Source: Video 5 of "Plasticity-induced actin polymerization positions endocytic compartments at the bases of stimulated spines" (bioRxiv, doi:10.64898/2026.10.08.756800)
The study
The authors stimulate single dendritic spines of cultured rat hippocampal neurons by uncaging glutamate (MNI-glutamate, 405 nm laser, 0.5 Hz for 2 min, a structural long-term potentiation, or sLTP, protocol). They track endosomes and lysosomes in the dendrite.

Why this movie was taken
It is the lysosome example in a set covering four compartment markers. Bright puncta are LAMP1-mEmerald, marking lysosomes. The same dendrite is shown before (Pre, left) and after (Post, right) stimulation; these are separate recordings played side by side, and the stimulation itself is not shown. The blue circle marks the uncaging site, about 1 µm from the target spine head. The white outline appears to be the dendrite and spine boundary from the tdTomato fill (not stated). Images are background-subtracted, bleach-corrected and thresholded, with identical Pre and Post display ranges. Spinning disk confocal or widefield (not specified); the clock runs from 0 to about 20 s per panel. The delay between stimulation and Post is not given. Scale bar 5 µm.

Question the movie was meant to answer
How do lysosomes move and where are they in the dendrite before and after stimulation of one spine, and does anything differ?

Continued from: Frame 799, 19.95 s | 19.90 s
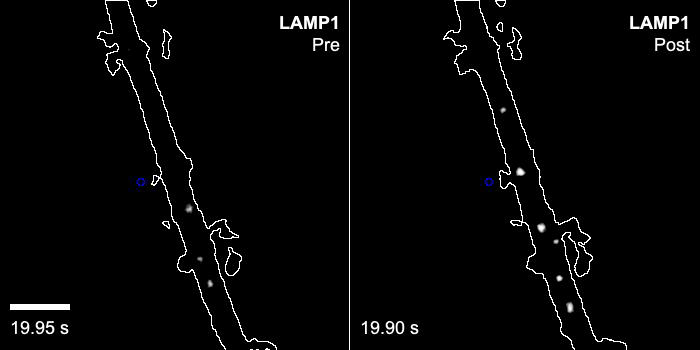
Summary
Lysosomes in this hippocampal dendrite alternate between fast runs, brief stops and long residence, as expected if motors on microtubules compete with tethers, obstacles and detachment. Motors and tethers are not visible here.

Before stimulation, a lysosome near the target spine's base left and ran about 8 µm by 1.6 s. Traffic then went both ways. Several lysosomes came from the far end toward the spine. Three of them halted within about 1 µm of its base, at 5.3–6.2, 7.9–8.1 and 9.9–10.1 s, and then left the same way; another passed without stopping. Others met residents and usually appeared to pass them, and a resident was as bright after such a meeting as before. Traffic peaked at about 4–10 s, then thinned after 12.5 s, while one resident away from the spine held its place.

After stimulation, two movers ran out of the field by 1.2 s and none were seen until a newcomer ran in at 11.6–11.9 s and stopped. The lysosome opposite the target spine stayed in the shaft for all 19.9 s, apart from a 0.5 µm excursion at 13–15 s. Late on, two lysosomes advanced from the far end.

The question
The movie answers this partly. Lysosomes move in both directions, pause and sit in the shaft, and none is seen in the target spine head in either recording. Two things differ. Near the spine base, stops of about 0.2–0.9 s in Pre become 19.9 s of residence in Post. Several lysosomes pass the spine in Pre, but none in Post. However, Post neighbours also stay, Pre has its own resident and quiet spell, and fast runs occur early and late in Post. Companion recordings point the same way: in a second stimulated LAMP1 dendrite, Pre traffic gives way to near stillness in Post, apart from one slow late run, while in a mock-stimulated Rab4 dendrite long runs continue. The mock uses another compartment, and each recording is one dendrite. With an unknown delay here, this movie fits a local loss of transport but does not by itself establish spine-specific capture.

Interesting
1. Lysosomes stop at nearly the same place, about 2 µm short of the protrusion, late in Pre and at 18.0–19.7 s in Post. This could mark a lasting actin patch, ER contact or microtubule discontinuity. Fairly sure of the coincidence, unsure of the cause. Test with long recordings alongside actin, ER and microtubule markers, then mild latrunculin.

2. Lysosomes run at about 6–9 µm/s in Pre, and one at about 6 µm/s early in Post, beyond the 1–3 µm/s usually reported (for example about 1.5–2.4 µm/s on average in axons, PMC9718525). One can be followed continuously across the field, about 30 µm in 5 s including its stops, so mistaken identity is unlikely. Cooperating motors or microtubule sliding might contribute, but clock or scale errors remain possible. Moderate confidence in the speed as displayed. Test by checking calibration, imaging faster and tracking microtubules.

3. Lysosomes already stop beside the target spine before stimulation, three times within about 1 µm of its base. A standing stall site, such as an actin patch of the kind known at spine bases (PMC6669925), could be what stimulation strengthens, turning brief stops into long ones. The stops are clear, but a link to the spine is a guess, since stops occur elsewhere too. Test by mapping stop sites against actin and all spines, before and after stimulation, with mock-stimulated LAMP1 controls.

